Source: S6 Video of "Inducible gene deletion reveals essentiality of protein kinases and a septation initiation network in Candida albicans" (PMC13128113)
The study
The authors use inducible gene deletion in the wild-type strain SC5314. A recombinase (FLP), switched on by overnight passage in an inducing medium, cuts out the last functional copy of a kinase gene in nearly all cells, and the cells are then observed. One of the genes is orf19.3456, an uncharacterized predicted protein kinase.

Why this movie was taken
It tests the role of the protein's predicted kinase activity. The cells carry an orf19.3456 allele at its own locus with lysine 41 changed to arginine (K41R, designed to be kinase-dead); the extra wild-type copy was removed by the overnight induction before filming. Cells were diluted, placed in a culture dish, covered with a YPD (rich medium) agar pad and kept at 30°C. Single panel, transmitted light (DIC), no fluorescent marker. One image every 5 min for 24 h; the printed clock reads hours:minutes. No scale bar is visible in the frames supplied.

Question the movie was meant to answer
How do cells left with only the K41R version of this kinase grow, divide and look over 24 h?

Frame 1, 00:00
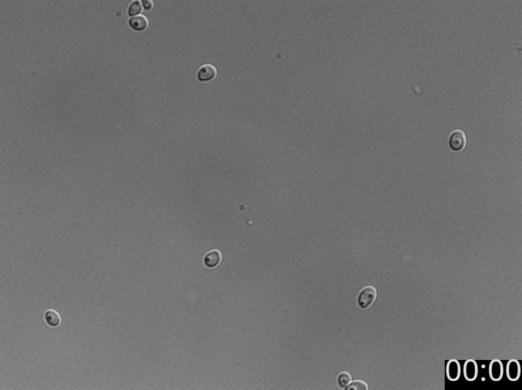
These *Candida albicans* cells are in the yeast form and look at rest, as expected after an overnight culture. Most are single, smooth ovals without a visible bud, probably paused in G1, and a few sit in small groups at the field edges, where budding and simple contact are hard to tell apart. None bears a filament. Inside, a rounded compartment, probably the vacuole, often holds a dark granule, and the intact, refractile outlines give no sign of lysis.

In rich medium at 30°C, wild-type yeast cells normally re-enter the cycle within an hour or two. Polarized actin and secretion build a bud, the nucleus divides across the neck, a septum forms and the cells separate, with a doubling time of roughly 1–1.5 h.

Here the only remaining orf19.3456 copy should encode K41R. In typical kinases this lysine positions ATP for phosphate transfer, so the mutant protein may still fold and bind partners while lacking catalysis. If activity is dispensable, these cells should bud and form microcolonies; if it is needed, growth, division or shape should fail. Wild-type protein made before excision could persist and mask a defect for the first divisions, and a rare cell may have escaped excision.

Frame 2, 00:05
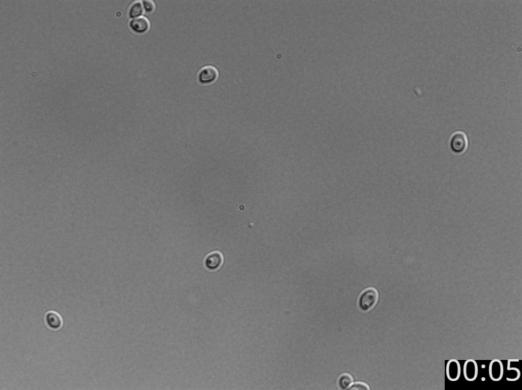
The cells remain unbudded and have not visibly grown, which is expected only five minutes after they met fresh medium. Cells leaving stationary phase must first sense nutrients, rebuild ribosomes and reach the size needed to pass Start, so this pause says nothing yet about the K41R kinase.

What does move is inside the cells. In the isolated cell nearest the lower left, the dark granule shifts from the edge of its rounded compartment toward the middle, and the granules in the larger oval cell are rearranged, while other cells' granules stay roughly in place. Such free movement fits a particle drifting by Brownian motion in a fluid-filled vacuole, like the polyphosphate-rich "dancing bodies" described in other yeasts, and so supports the earlier vacuole reading, though a slight focus change could contribute. It does not by itself show metabolic activity. The outlines stay smooth and refractile, with no sign of lysis.

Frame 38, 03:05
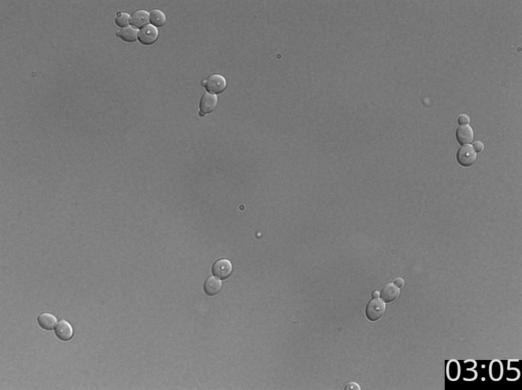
The K41R cells have left their resting state and are dividing as yeast. For a little over 90 minutes they stay unbudded and swell slightly, probably rebuilding biosynthetic capacity before Start. Buds then appear on all the isolated cells between about 01:40 and 02:05, and enlarge to near mother size over the next 30–60 minutes. Wild-type cells filmed for the same study need a similar or slightly longer lag, so the pause is not a sign of the mutation.

By 03:05, mother and daughter in three pairs both carry new small buds, implying that nuclear division has given each a nucleus. These come roughly 65–75 minutes after the first, a pace close to wild type. The other two pairs have not visibly rebudded. Daughters bud at the end away from their mother, and mothers near the previous neck, so polarity selection appears to work. Pairs remain attached, so septum splitting cannot be judged.

The granule stays in the mother, probably in its vacuole; its switch from dark to bright is a focus effect.

No early defect shows, but leftover wild-type protein could still be supporting these first cycles.

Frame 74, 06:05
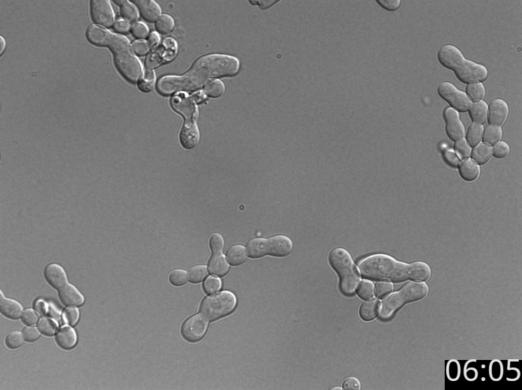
The K41R cells can still grow, but their division is now failing. Until about 04:05 they bud as ordinary yeast, and earlier mothers stay small and round. From about 04:20–04:35 the youngest cells, mostly at branch tips, become swollen dumbbells whose mother and bud lobes join through an abnormally broad neck. The largest show no obvious septum or new bud, although both lobes keep expanding for over an hour. The area covered by cells almost doubles between 03:05 and 04:05, as in control cells filmed for the same study, and still grows about 1.6-fold in the last hour against 1.9-fold in the control, whose cells stay small and round. Surface growth has therefore outrun division, possibly because septin organization, mitotic exit or cytokinesis is blocked; DIC shows no nuclei to distinguish these.

A delay of two or three divisions fits dilution of leftover wild-type protein, and suggests that the kinase activity is needed.

Between 05:55 and 06:00 two dumbbells, one beneath the upper-centre giant and one at the edge of the upper group, burst abruptly. Their full lobes become shrunken envelopes with clumped granules, and fine material appears outside the second, probably wall failure under turgor. Bright cells elsewhere may simply be stacked out of focus.

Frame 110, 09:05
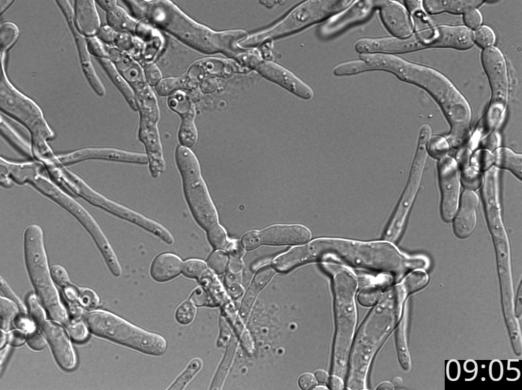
The K41R cells have switched from swelling to sustained tip growth while division still lags. The dumbbells stretch mainly from their bud ends, and in the right-hand group one becomes a long curved tube, its broad neck largely smoothed out by 08:05. From about 08:05 the giant cell in the lower-right cluster also sends up a narrow filament. Polarized secretion and wall building therefore still work.

Most tubes vary in width and show no clear septa. YPD at 30°C normally favours yeast growth, and polarized growth is a common response to cell-cycle arrest in *C. albicans*: cells depleted of the mitotic-exit kinase Cdc15 arrest with large buds, swell, then form wide filaments [PMC5995815]. This is therefore probably arrest-driven elongation rather than ordinary hyphal induction. Budding is not abolished: a mother at the base of the right-hand group forms a new bud around 07:25–07:35, which becomes a dumbbell.

Lysis is recurrent and abrupt, each time within one five-minute interval. The lower-centre dumbbell collapses by 06:20, the upper-centre giant by 07:15 after growing a narrower tip, the long tube of the upper group by 08:00, and a tube below the central junction by 08:55, scattering vesicles. Wall or membrane failure under turgor is likely, but its cause is unclear.

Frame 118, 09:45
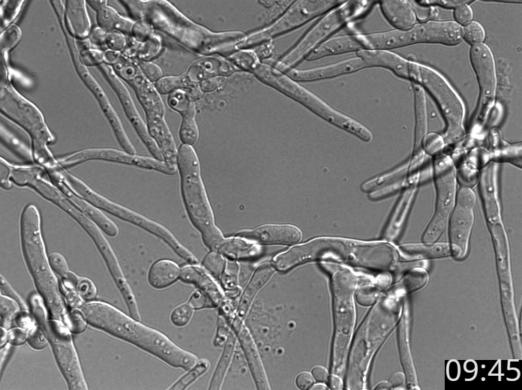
The K41R cells are now in steady tip growth, still building wall and membrane without returning to yeast-like division. The upper-centre tube lengthens throughout the 40 minutes, and much of the newest growth is narrower than the swollen segment behind it, so secretion is probably focused on a smaller tip zone. The lower-right giant, which already carries one filament, puts out another projection around 09:20 that extends at a similar pace, which suggests that a second polarity site has become active. The right-hand group's dumbbells keep elongating as their waists become less distinct. Two further tubes emerge there: their out-of-focus tips first show beside the round cell at about 09:10–09:15, then advance side by side and become sharper, so this is growth from above or below the focal plane rather than a sudden event.

Clear new septa are not evident, fitting continued growth without completed division, though DIC cannot show whether nuclei still divide. No new lysis is clear. The granular tube below the central junction keeps extending, so granularity alone does not mean death.

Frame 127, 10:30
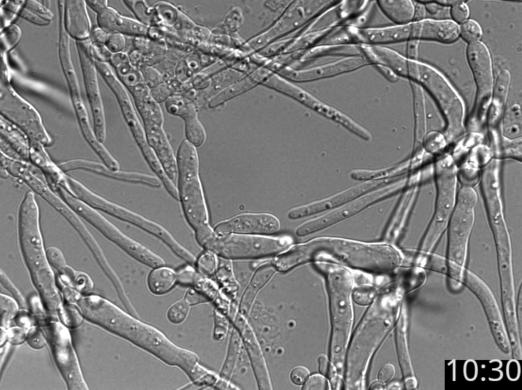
The K41R cells split into two fates: many keep extending by tip growth, while others lose integrity. The lower-right giant's second projection advances steadily, about tripling its visible length and curving alongside a neighbouring filament. Tubes from the right-hand group also extend, and a third tip comes into view there around 10:20, so secretion still supplies several growing tips. The shorter dumbbells elongate more slowly.

Between 10:00 and 10:10 the swollen segment behind the upper-centre tube collapses into granular material. That tube, which had been advancing, recoils slightly and then stops. At the far left a giant body turns granular at about the same time, and two narrow tubes leading from it shorten or thin. This is probably turgor loss spreading through connected cytoplasm, which supports the idea that sealing septa are missing, though overlap makes the connections uncertain. Rupture in swollen bodies suggests a wall unable to contain pressure at large diameter, but DIC cannot separate that from another cause of death.

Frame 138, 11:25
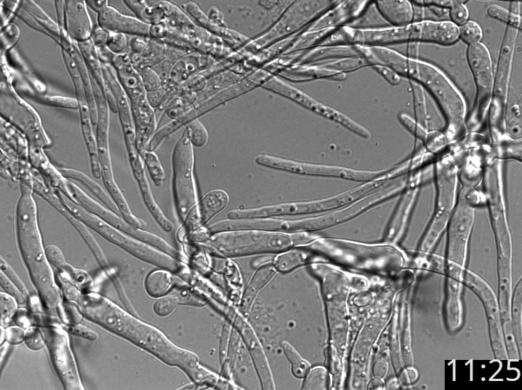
The K41R cells are still adding surface at polarized tips, but swollen bodies keep failing. The third tube from the right-hand group lengthens at a nearly constant rate throughout, and its two neighbours advance alongside it, so wall and membrane delivery remains steady without clear new septa. The upper-centre tube, by contrast, stays fixed, strengthening the view that collapse of its swollen base ended its growth.

Between 10:50 and 11:00 a swollen body in the lower-right cluster abruptly loses its smooth interior and becomes granular with large vesicle-like remnants, probably another rupture. Nearby tubes survive, so death does not pass to every touching cell.

New polarity sites still form: a small round cell at the base of the right-hand group sends out a narrow projection from about 11:00, and one near the lower edge makes an elongated bud. Probably these older, rounder cells are re-entering budding, but now also over-elongate. The short granular cell at the central junction tilts as advancing tubes reach it, probably pushed by their turgor-driven growth.

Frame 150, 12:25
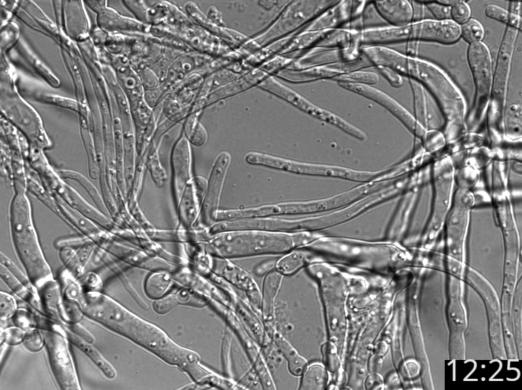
The K41R cells still put most new material into growing tips, but individual tips now behave differently. The third tube from the right-hand group, steady until now, almost stops after about 11:35 without visible collapse, so growth can cease without lysis; lost polarity or failing turgor is possible. The narrow projection from the small round cell at that group's base meanwhile lengthens severalfold at a steady pace, confirming a lasting polarity site.

Another tube emerges past the central junction by 11:45 and advances quickly, probably the lower right-hand tube passing the crowded cells. The tube above it seems to meet the junction, and an upright narrow tube then rises there from about 11:55. This could be the same tip deflected by contact or a new outgrowth; overlap hides the origin.

One blunt, downward-growing tube extends past its old end, leaving a waist there. This may mark narrowed or renewed tip growth; no septum is clear. No new rupture is evident, and collapsed bodies do not recover.

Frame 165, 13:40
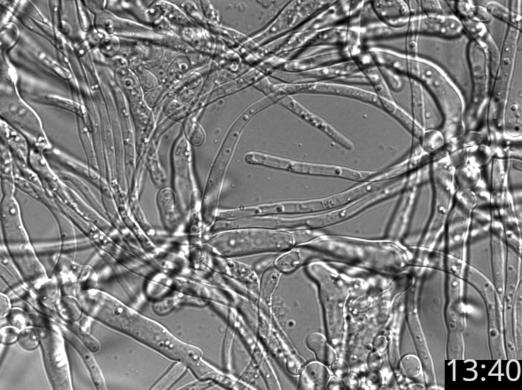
The K41R cells keep feeding narrow growing tips, while their broad, older segments barely change, so polarized growth now outweighs swelling. The tube passing the central junction runs on toward the left and leaves the field by about 12:50. The upright tube there lengthens steadily and curves until its path meets the shrinking gap to an opposing tube from the right-hand group. From about 13:15 the two look like one arc, but overlap explains this as well as tip contact does, and fusion cannot be inferred.

The stalled third tube stays intact without advancing, now about two hours after it stopped. The upper-centre tube, whose base collapsed earlier, slowly shortens and tapers at its tip, fitting continuing turgor loss in a dead or dying segment.

At the junction, several tubes rise out of focus, and a rounded cell tilts or lifts after 13:15, probably pushed as tubes pile up in limited space. A rounded cell at the lower edge appears to carry a new bud, so budding probably persists. No abrupt new rupture is clear.

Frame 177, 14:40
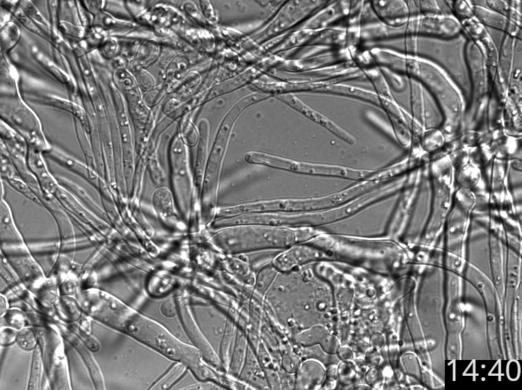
The K41R cells keep adding wall and membrane at scattered tips, but loss of integrity now claims narrower tubes as well as giant bodies. Between 13:50 and 14:00, tubes running from the central junction toward the lower edge lose their full, smooth contents, leaving thin outlines and granules near their far ends. Loss of turgor after wall or membrane rupture is the likely cause, so a small diameter is not full protection.

Between 14:30 and 14:40 the broad granular body in the lower-right cluster and the blunt tube beside it abruptly break up into granules and vesicles. The body already looked damaged, so this may be a late burst of its remaining envelope, or of the adjoining tube, rather than a fresh death of the body itself.

At the central junction, an out-of-focus tube lengthens steadily and another narrow upright tip is visible by 14:40; near the right-hand group a further tip comes into view from about 14:20 and advances. The stalled third tube remains intact but does not resume growth. No clear return to yeast-like division is evident.

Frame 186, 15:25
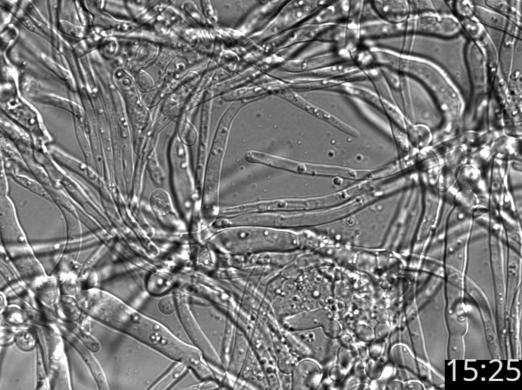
The K41R cells keep extending tips while another large cell bursts. Between 14:55 and 15:00, the broad, smooth segment above the granular lower-right body suddenly flattens into a crumpled envelope, and vesicles appear in the neighbouring gap, as expected if turgor expels cytoplasm through a failed wall. The full segment leading to the central junction, which looked continuous with it, keeps its smooth contents through 15:25. Either a septum or plug seals that boundary, or two cells merely abut, so the earlier idea of freely connected cytoplasm may not hold everywhere. At the far left, a broad body with a scalloped edge, smooth until 15:15, fills with granules and vesicles by 15:20, probably a second loss of integrity.

Beside the burst body, a short tube lengthens until it nears an upright tube, then swings upward and grows on past it, probably deflected by contact or by loosened surroundings. The narrow upright tip at the central junction and an out-of-focus tube near the right-hand group also advance steadily, so polarized secretion persists. The stalled third tube remains intact but still.

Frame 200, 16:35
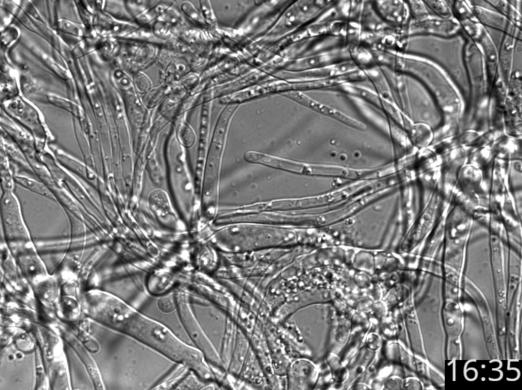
The K41R cells still send out growing tips, but intact tubes keep losing their full contents. Below the right-hand group, a blunt tip comes into view at about 15:50 and advances steadily until 16:35, so secretion and wall synthesis remain polarized even this late.

Between 15:40 and 15:45 the long smooth tube running inward from the chain of round cells at the upper right bursts. Most of its length turns into a ragged row of granules, while the stretch next to the chain narrows but keeps a smooth outline. That stretch has probably lost turgor, with a cross-wall or plug perhaps holding its contents, though overlapping tubes hide the boundary.

The two long tubes joining the right-hand group to the central junction turn more granular from about 16:10 and look thinner by 16:35, more like a slow leak or failing metabolism than a burst. Just above the junction, a narrow tube fills with a row of granules by about 16:00, which could be vacuolation or early death. The full segment beside the older burst body also looks less smooth, so any septum or plug there gave it only temporary protection, or it failed independently.

The burst body's remnants condense and pull back, opening a gap. The stalled third tube remains intact but does not grow, and clear yeast-like division has not returned.

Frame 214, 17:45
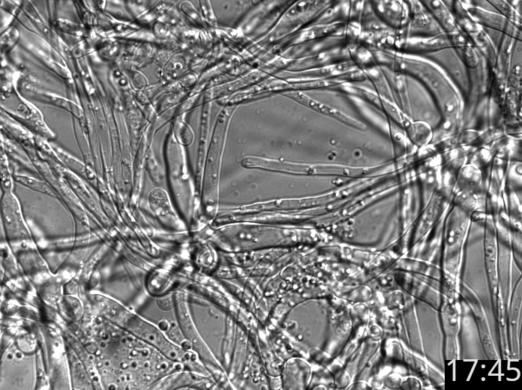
The K41R cells are still making new tips while another giant loses integrity. Between 17:20 and 17:35 the broad, smooth tube running from the lower-left cluster abruptly empties, leaving a thin envelope amid scattered vesicles and granules, many apparently outside its outline. It had looked full and intact until then, so this is probably explosive wall failure with turgor driving out cytoplasm and organelles. Parts of the cluster at its base lose their rounded outlines at about the same time, through shared cytoplasm, separate death or mechanical disturbance.

To the right of the older burst body, a blunt tip emerges beside an upright tube by 16:45 and advances steadily toward the debris, reaching its edge around 17:10–17:20. Polarized secretion therefore persists near dead cells; overlap hides whether this is a side branch or a separate cell.

The stalled third tube gains no length and looks thinner by 17:45, possibly from falling turgor, though focus may contribute. No clear return to yeast-like division is visible.

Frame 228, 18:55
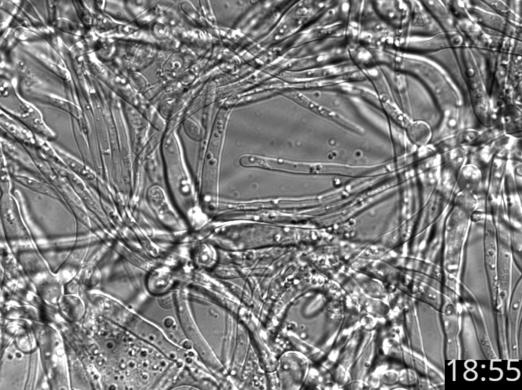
The K41R cells still support at least one new growing tip, even among their dead neighbours. Below the debris of the older burst body, a blunt, smooth outgrowth comes into view around 18:10–18:20 and lengthens into the open gap through 18:55. The steady, one-directional extension fits continued secretion and wall synthesis in a surviving compartment. Overlap hides its base, so it could be a side branch, a late bud or an existing tube rising into view, and it cannot yet be called yeast-like budding.

Elsewhere growth is sparse. The stalled third tube keeps its length while granules inside it shift and regroup; such movement needs only fluid contents, so it does not prove the tube is alive. The recently burst lower-left tube remains a field of vesicles and finer granules, and the older debris rearranges and settles without recovering. The broad upright tube above the central junction stays smooth and intact. No clear new explosive rupture is visible, so loss of integrity remains staggered from cell to cell.

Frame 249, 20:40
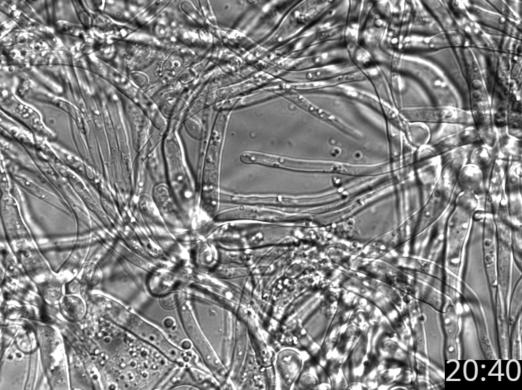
The K41R cells still sustain a few growing tips late in the movie, while another tube loses its integrity. The outgrowth below the older burst body elongates along its axis until, by about 19:50, it spans the gap as a straight tube and meets crowded cells. This makes tip growth of a filament the better reading than a late yeast bud, though its base remains hidden. Beside the round cell at the right-hand group, a second blunt tip comes into view around 19:50 and advances steadily through 20:40, so at least some compartments keep secretion and wall synthesis polarized.

At the upper left, a broad, smooth tube seen around 19:50–20:05 gives way by 20:20 to a field of granules and vesicles, probably another turgor-driven rupture. The broad upright tube above the central junction also looks less full and more irregular by 20:40, possibly from gradual turgor loss, though focus may contribute. The stalled third tube does not resume growth, and no clear return to yeast-like division is visible.

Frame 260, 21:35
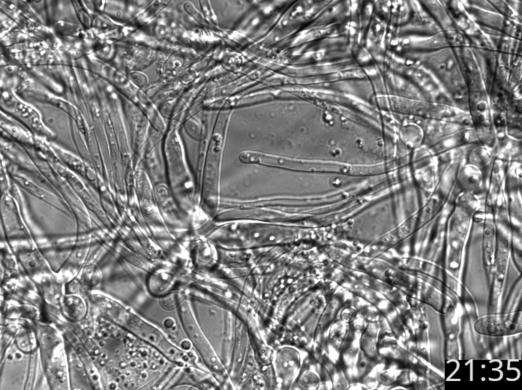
The K41R cells end a stretch of steady tip growth with another burst. The second blunt tip beside the round cell at the right-hand group advances fastest until about 21:00, then slows almost to a stop while still intact, so its arrest precedes the nearby rupture. At the far right, a different blunt tip enters the field around 21:15 and moves inward through 21:35, evidence that some compartments probably still target secretion and wall synthesis to a tip.

Between 21:25 and 21:35, the broad curved tube above the right-hand group, smooth until then, loses its full outline and becomes granular. New granules appear around it and in the open gap, probably cytoplasm driven out by turgor through a failed wall. Neighbouring cells shift and come into focus together, and the narrow granular tube in the gap vanishes from its old path, probably displaced or collapsed as the crowded stack relaxed. No clear return to yeast-like division is visible.

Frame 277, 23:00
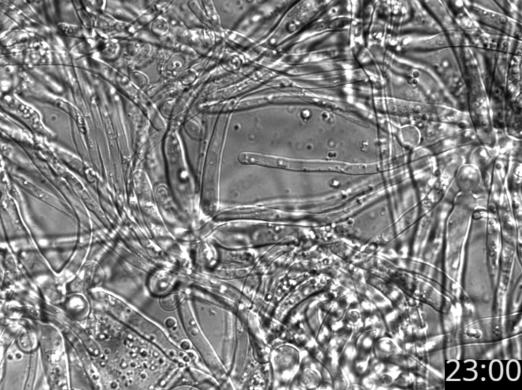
The K41R cells still support at least one vigorously growing filament after 23 hours. The blunt tip that entered at the far right keeps moving inward, crossing the lower ends of the upright tubes by about 22:05 and reaching crowded cells by 22:20, after which overlap makes it hard to follow. A cluster of vacuole-like granules lags behind the tip and shifts inward too, as expected if the organelles move up while secretion and wall building stay focused at the front.

Two other tubes show that growth can stop without rupture. The blunt tube beside the round cell at the right-hand group, which slowed around 21:00, gains no further length but keeps its outline despite the burst next to it. The third tube, in the central gap, has not advanced since about 11:35 and is still outlined more than eleven hours later. A cross-line at the third tube's base by 23:00 lies where upright tubes pass over it, so overlap is as likely as a septum.

Near the lower-left cluster a rounded cell becomes strongly refractile between 22:05 and 22:20, and one at the central junction appears narrower, probably through tilting or lifting as the stack settles, though shrinkage is possible at the junction. No clear new rupture or yeast-like division appears.

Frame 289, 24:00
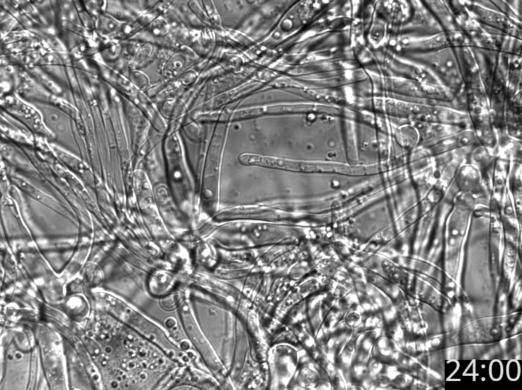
The K41R cells are still building wall and membrane at 24 hours. A tube from the crowd above the central gap pushes a blunt tip steadily downward into the gap from about 23:15, and by 24:00 its tip overlies the stalled third tube. It stays out of focus there, so it probably passes at another depth. The stalled tube keeps its length and outline, and the cross-line at its base is no longer distinct, which weakens the septum reading. The new tip advances at about half the rate the third tube showed before it stalled, so tip growth late in the day is probably slower, though vertical growth would also shorten the visible path. Bright granules shift inside the broad upright tube below the right-hand group, showing fluid contents but not proving viability. No new rupture is clear.

Over the day, these cells budded normally for a few cycles, then swelled, elongated without clear division and often burst. This fits loss of kinase activity once wild-type protein was diluted: growth and polarity persist, while division and integrity fail. The movie cannot show whether K41R protein is stable, or whether nuclei kept dividing.

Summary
*Candida albicans* yeast grow by aiming secretion and wall synthesis at a bud, then dividing nuclei, building a septum and separating. These K41R cells began as resting, mostly unbudded ovals (00:00), budded between about 01:40 and 02:05, and budded as ordinary yeast until about 04:05. From about 04:20–04:35 the youngest cells became swollen dumbbells with broad necks, so surface growth had outrun division. By 09:05 their bud ends were extending as tubes, and by 09:45 narrower tips were growing from swollen bodies. Polarized growth continued in some compartments to 24:00, though other tips stopped while intact, one from about 11:35 to the end. Loss of integrity began at 06:00 and recurred cell by cell, usually within one five-minute interval, with clear bursts at about 07:15, 08:00, 10:05, 10:55, 14:00, 14:40, 15:00, 15:45, 17:35, 20:10 and 21:35. The likely sequence is that leftover wild-type kinase supported the first cycles, and its dilution left growth and polarity working while division and cell integrity failed. That mechanism is inferred, since no protein was imaged.

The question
Cells left with K41R grow extensively but do not sustain yeast-like division; they swell, elongate into uneven tubes and often lyse. The movie answers the descriptive question clearly: compare small ovals at 00:00, swollen bodies and tubes at 09:45, crowded filaments at 13:40, and burst-cell debris at 18:55 and 24:00. Some budding persisted around 07:25 and 11:25, so the block is incomplete or uneven. Companion movies of the study strengthen the reading: wild-type and control cells fill the field with small yeast within about 8–12 h, whereas cells deleted for orf19.3456 go through the same dumbbells, tubes and bursts on a similar schedule. K41R therefore looks like loss of function, which supports a need for kinase activity, but the protein may be unstable, and DIC shows neither nuclei nor reliably shows septa. The sequence resembles depletion of the mitotic-exit kinase Cdc15, where cells arrest as large-budded cells, swell and form filaments without septa [PMC5995815]; whether this kinase acts at that step is a guess.

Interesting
1. Bursting was frequent in swollen bodies, later also in narrower tubes. The wall may be too weak for turgor, directly or because oversized cells strain it. In the companion movie of auxin-depletable orf19.3456 cells, tubes are slimmer and no obvious burst was seen in sampled frames, which favours strain from swelling, though the strain and starting state differ. Confidence: high for lysis, low for cause. Test sorbitol rescue, with propidium iodide and wall stains.

2. The youngest cells became giants while earlier mothers stayed small and round. Older cells may retain more wild-type kinase, or daughters may depend on it more at division. Already-budding auxin-depletable cells elongate within about 1–2 h, which fits a delay set by leftover protein here. Confidence: moderate for the pattern, low for cause. Track lineages with tagged wild-type kinase, septin and nuclear markers.

3. At 14:55–15:00 one segment burst while the seemingly continuous one kept smooth contents through 15:25; at 10:05, damage seemed to spread. Some boundaries may be sealed by septa or plugs, others open. Confidence: low, because overlap hides connections. Test with Calcofluor White, cytoplasmic GFP photobleaching across junctions, and laser puncture.

